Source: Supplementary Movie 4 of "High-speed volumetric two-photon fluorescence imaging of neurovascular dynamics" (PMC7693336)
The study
The authors use a two-photon microscope whose focus is stretched along the depth axis (a Bessel focus, about 67 µm long), so one 2D scan gives a projected view of a whole volume. They use it to film blood vessels through a cranial window over the left visual cortex (V1) of head-fixed, awake mice.

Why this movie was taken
It belongs to the blood flow part of the study. The blood is labelled with Texas Red bound to 70-kDa dextran, injected into the bloodstream; red blood cells do not take up the dye. Single grayscale panel, linear fluorescence scale. Each frame is a projection of a 416 × 416 × 80 µm volume, so vessels at different depths overlap; the volume is probably the one 0–80 µm below the pia, but the movie legend does not give the depth. Recorded at 99 volumes per second for about 5 s; clock in seconds at top left. Scale bar 100 µm. The genotype of this mouse is not stated, and no stimulus or drug is mentioned.

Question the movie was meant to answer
What can be seen of blood movement in vessels of different sizes across the volume at this imaging speed?

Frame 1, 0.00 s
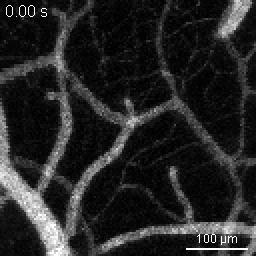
The blood supply of awake mouse visual cortex is filmed here through its plasma: the 70-kDa dextran circulates in the lumen while red cells exclude it, so a passing red cell should appear as a moving dark gap. In cortex generally, pial arteries feed penetrating arterioles, capillaries exchange oxygen and nutrients with the tissue, and venules return the blood to surface veins. The recording asks how well that flow can be followed at about 10 ms per volume, from large trunks to capillaries that red cells pass nearly in single file.

At this moment every vessel class is perfused with labelled plasma. A trunk about 34 µm wide lies beside two branches of about 16–18 µm that run up to it, while capillaries form a faint, fine mesh between the larger vessels. The trunk is brightest largely because the projection sums a thicker column of plasma. Short branches with blunt, bright ends probably turn down into the cortex there. The tissue between vessels is dark, so the dextran shows no obvious leak, as expected with an intact blood–brain barrier.

The branching tree could be venous, but one frame gives no flow direction, so artery and vein remain unassigned. Mottling in the wide vessels may be noise as much as red cells.

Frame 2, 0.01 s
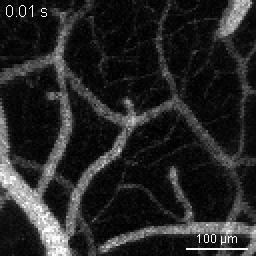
Over these 10 ms the vessel walls hold still while the blood inside presumably moves on. The trunk, its two branches and the capillary mesh keep their calibre and layout, as expected, because smooth muscle in cortical arterioles generally takes hundreds of milliseconds or more to change tone.

Inside the lumens, the fine mottling of the plasma label is rearranged, and several thin capillaries are bright and broken at different points than before. Red cells changing position could do this: at typical capillary speeds of around 1 mm/s, a cell advances about 10 µm per volume, slightly more than its own length. In wide vessels, flow of several mm/s would carry cells tens of micrometres, so the pattern would be largely replaced. Photon noise would also reshuffle it, however, and no single gap can be matched between the two moments. Flow direction, and therefore artery or vein, remains unassigned.

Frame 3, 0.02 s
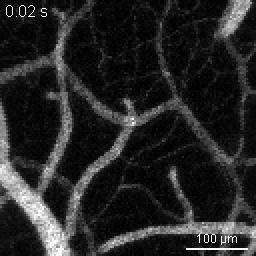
Blood presumably keeps moving through an unchanged vascular bed: the trunk, its branches and the blunt-ended side vessels show no clear change of calibre, and the tissue stays dark.

The thinnest vessels again differ most. The capillary between the right-hand branch and the lower horizontal vessel had a bright end a moment ago that has now faded, while a few faint segments of the mesh above the central junction have become easier to trace. In a tube barely wider than a red cell, one cell replacing a plasma gap can remove most of the local label, so such switching within 10 ms is plausible. With so few photons from so little plasma, noise could do the same, and no gap can be followed from one position to the next.

A dim vessel passes across both branches without visibly joining them, probably at another depth. Flow direction is still unresolved.

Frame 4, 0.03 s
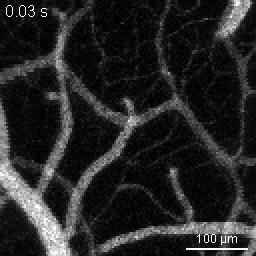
Plasma and red cells are redistributing inside a bed whose calibre is steady. The trunk and both branches keep their width. An awake mouse's heart generally beats about every 100 ms, so the 0.03 s recorded so far spans only part of one cycle, too little to judge pulsatility.

Movement is beginning to show in the upper capillary that slopes from below the right-hand junction toward the right-hand branch: its beads and gaps have stepped about 5 µm per volume away from the junction, or about 0.45 mm/s. The pattern is faint, but it moves the same way at each step.

Elsewhere the capillaries only flicker. The left limb of the looped capillary is harder to trace while its right limb remains visible. The faded limb is about 60 µm long, and its average signal has dropped by only about a tenth, within ordinary scatter. A red cell moving at around 0.5–1 mm/s covers only 5–10 µm per volume, so cells entering or leaving could not empty the whole limb in this time. Low photon counts explain the fading better. Artery and vein remain unassigned.

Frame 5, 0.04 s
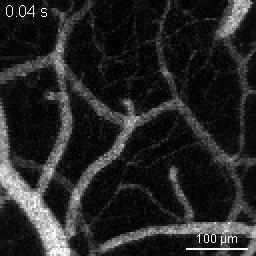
Blood is moving through a bed whose walls hold still, and five volumes are just enough to see it. In the capillary below the right-hand junction, the pattern of plasma and gaps has again stepped about 5 µm away from the junction. In the wide vessels, the mottling of plasma and cells does not merely reshuffle: part of it reappears about 25–30 µm farther along both branches, toward the trunk, which corresponds to roughly 2.5–3 mm/s. The match is weak after so few volumes, but it points the same way in both. If it holds, the branches empty into the trunk, as venules empty into a vein.

The left limb of the looped capillary can be traced again along most of its length. Clearing about 60 µm of red cells and refilling it with plasma in one volume would need roughly 6 mm/s, well above typical cortical capillary speeds, so a passing train of cells is unlikely. The limb probably stayed perfused throughout, with its few photons fluctuating around the detection limit. The thin vessel arching toward the upper-right trunk has become patchier; noise and moving beads could both contribute.

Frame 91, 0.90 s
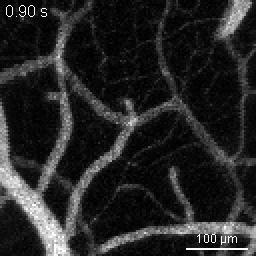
Blood flow becomes directly visible in this interval. From about 0.40 to 0.54 s, a dark plasma-poor gap, probably a packed train of red cells, slides about 150 µm down the slender vessel that descends to the right-hand junction, at about 1.2 mm/s. In the left limb of the looped capillary and the capillary below the right-hand junction, beads and gaps drift steadily at about 0.45 mm/s. The beading is therefore at least partly red cells and plasma passing in file, and not only noise.

In the wide vessels no single cell stands out, but the mottling is carried along. Both branches flow into the trunk at roughly 2–3 mm/s, and the trunk itself flows at about 4 mm/s. Small vessels converging on a larger, faster one make the trunk probably a vein and the branches its venules.

The trunk, its branches and the lower horizontal vessel still keep their calibre over almost 0.9 s, roughly eight to ten heartbeats at a typical awake mouse rate. No motion can be measured in the lower horizontal vessel, whose flow may be too fast for 10 ms steps. The tissue remains dark, with no sign of leak.

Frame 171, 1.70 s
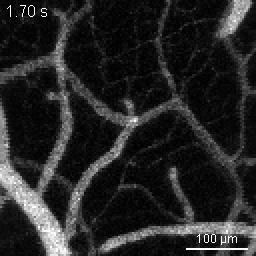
The lower horizontal vessel is dilating, which marks it as an arteriole. Since about 1.0 s its narrower stretch, nearest the trunk, has widened from about 14 to 15.5 µm, roughly 10%, with both walls moving apart. The blunt-ended side vessel widens with it by about 5% and brightens. The trunk and its two branches do not change, as expected if they are a vein and its venules. The shared dilation suggests that the side vessel is a penetrating arteriole turning down into the cortex. Relaxing smooth muscle would act on this time scale. In awake mice, brief whisker stimulation dilated pial arteries by about 7.5%, peaking within 1.3–2 s (PMC7481125), so spontaneous neural activity is a plausible trigger here, though nothing in the movie reports it.

Meanwhile blood keeps its course. A capillary reaches the loop from below the right-hand junction, and the same sequence of cells and gaps passes down it into the loop's left limb at about 0.45–0.5 mm/s, so these are one continuous channel. The slender vessel descending to the right-hand junction looks narrower now, but its measured width is steady. No leak appears.

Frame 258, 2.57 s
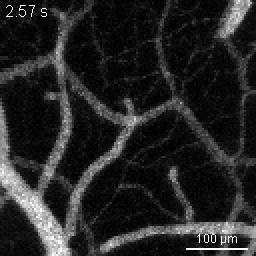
The arteriole has passed the peak of its dilation and flow downstream has quickened. The lower horizontal vessel was widest at about 1.9 s, near 15.7 µm or 12% above its resting width, and is still about 15.3 µm now, with its penetrating side vessel also still wide. Around the peak, blood in capillaries and small vessels ran about 9% faster on average than in the first second; the slender vessel above the right-hand junction rose from about 1.1 to 1.3 mm/s. This is the expected order if widening an arteriole lowers resistance and more blood is driven through the bed, though timing alone does not prove the cause. The trunk and its branches keep their calibre while flow in them continues.

The thin capillary that curves up to the right-hand branch near its junction does not join it. Its blood moves away from the junction, and its sequence of cells and gaps matches that of a thin capillary on the far side, arriving later by about the time needed to cross. It therefore passes at another depth and says nothing about whether the branch is a venule. No dextran leak appears.

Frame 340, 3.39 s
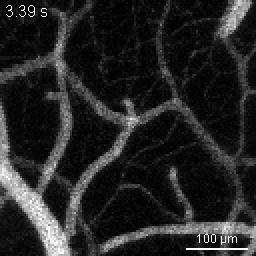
The arteriole is returning to its resting tone. The lower horizontal vessel has narrowed from about 15.3 to 14.2 µm over these 0.8 s, close to where it began, and its penetrating side vessel has narrowed and dimmed with it. Speed in the smaller vessels was highest around 2.5 s, roughly half a second after the arteriole was widest, about 11% above its starting value on average, and has since eased. One smooth rise and fall over about 2.5 s is much slower than a heartbeat and fits a transient dilation by smooth muscle. Whether it belongs to a regular vasomotion rhythm cannot be told from one event.

The trunk and its two branches kept their calibre throughout, so the change in tone was confined to the arterial side.

The left limb of the looped capillary can be traced almost continuously, and its cells and plasma gaps keep moving at about 0.45–0.5 mm/s. It was not blocked by a lodged cell. The dark specks in the trunk are probably noise rather than single red cells, since plasma above and below would largely hide one. No dextran leak appears.

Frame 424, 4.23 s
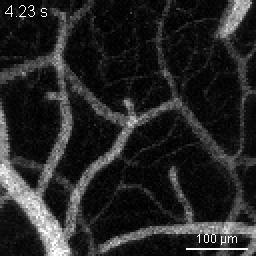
The arteriole has settled back to rest. The lower horizontal vessel is again about 14.1 µm wide in the stretch that had dilated, and its penetrating side vessel is slightly dimmer than at the start. The trunk stays at 34 µm and its branches at 16–18 µm. Flow in the smaller vessels remains slower than at its peak, though slightly above its first-second value on average, so the bed has not become static.

Blood continues to run from the right-hand capillaries into the loop's left limb and from both branches into the trunk. The capillary that enters the loop is again visible along the same path. Its cells and gaps have kept passing along it, so it is a fixed, perfused channel near the detection limit rather than a newly opened one. The loop's right limb looks patchier, but its signal does not follow that of the left limb, even though the two appear to meet at the top. They may be separate vessels overlapping in depth rather than one continuous loop. No dextran leak appears.

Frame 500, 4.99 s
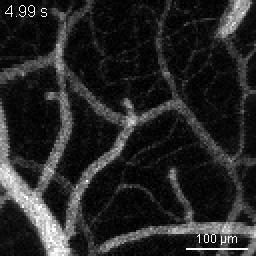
The cortical bed ends the recording with the arteriole at rest and the veins unchanged, but with blood flowing throughout. Almost 5 s have captured one dilation and recovery in the lower arteriole and its penetrating branch, and about 57 heartbeats. The heartbeat shows in the flow, not in the calibre: speed in the trunk, its two branches and the vessels leading to the right-hand junction rises and falls together at 11.5 Hz, or about 690 beats per minute, within the 7–14 Hz range of awake mice (PMC7441569).

The looped capillary's right limb can be followed to the base of the blunt-ended side vessel, where that vessel meets the lower arteriole. The limb's mottling appears to move away from that base, at roughly 7 mm/s, although the evidence is weak. This would fit a branch fed by the arteriole and not a capillary draining into a venule.

Movement can therefore be followed in many capillaries and through the venules to the vein. It stays unresolved in the arteriole, where cells probably travel too far between volumes or average out through depth. No dextran leak appears.

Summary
Blood moves through awake mouse visual cortex from arteries through capillaries to venules. Here the dextran marks its plasma, and red cells appear as gaps. From 0.00 s, plasma filled a trunk about 34 µm wide, branches of about 16–18 µm and a faint capillary mesh, and no leak appeared by 4.99 s. Some capillary flicker between 0.00 and 0.04 s was noise, but much of the beading was flow: in several capillaries, gaps and plasma drifted steadily at about 0.45–1.2 mm/s. From 0.40 to 0.54 s, one dark gap slid about 150 µm down the slender vessel to the right-hand junction.

Both branches emptied into the trunk at about 2.4–2.9 mm/s, and the trunk flowed at about 4.2 mm/s, so the trunk is probably a vein. The lower horizontal vessel is probably an arteriole. From about 1.0 s it dilated by up to 12%, from about 14 to 15.7 µm at 1.9 s, and it was back by about 3.6 s. Its blunt side vessel dilated too, by about 5%, while the trunk and branches did not. The kymograph crosses the arteriole where it widened least, so it hardly shows this.

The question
Largely yes. At 99 Hz, capillary flow can be followed from one volume to the next, at about 5–12 µm per step. In the branches and trunk, single cells do not stand out, but mottling carried about 24–42 µm per volume gives speed and direction once many volumes are combined. The heartbeat appears as an 11.5 Hz rise and fall of speed, shared by the trunk, its branches and their neighbours.

Motion was not resolved in the arteriole. Its flow may be too fast for 10 ms steps, or its cells may average out through depth; other work in awake mice finds much faster flow in arterioles than in venules (PMC9191662). The scarce signal also leaves some thin or dim vessels unmeasured.

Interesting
First, capillaries and small vessels sped up by about 11% on average, peaking near 2.5 s, about half a second after the arteriole was widest. Increased local supply is a likely reason, but cause is not shown. I am fairly sure of both changes. Neural or behavioural recording, with many such events, would test the link; spontaneous activity, or movement of the animal, could have triggered the dilation.

Second, the diagonal vessel that seems to link the trunk's two branches probably bypasses them. Flow patterns pass from the right-hand diagonal, across the central junction, into this vessel and on into the vessel leaving at the far left, but hardly appear in either branch. A crossing at another depth fits better than a closed loop, although streams that do not mix could also explain it. The branch at the central junction may instead be fed by the blunt spur there, as an ascending venule. A depth-resolved stack would decide.

Third, one capillary passes the right-hand junction without joining it: its sequence of cells and gaps appears on both sides with the expected delay. It then feeds the left limb of the looped capillary, while the right limb carries a different signal, so the loop may be two overlapping vessels. I am confident of the passage and less so of the two limbs. A stack, or line scans along each limb, would test it.

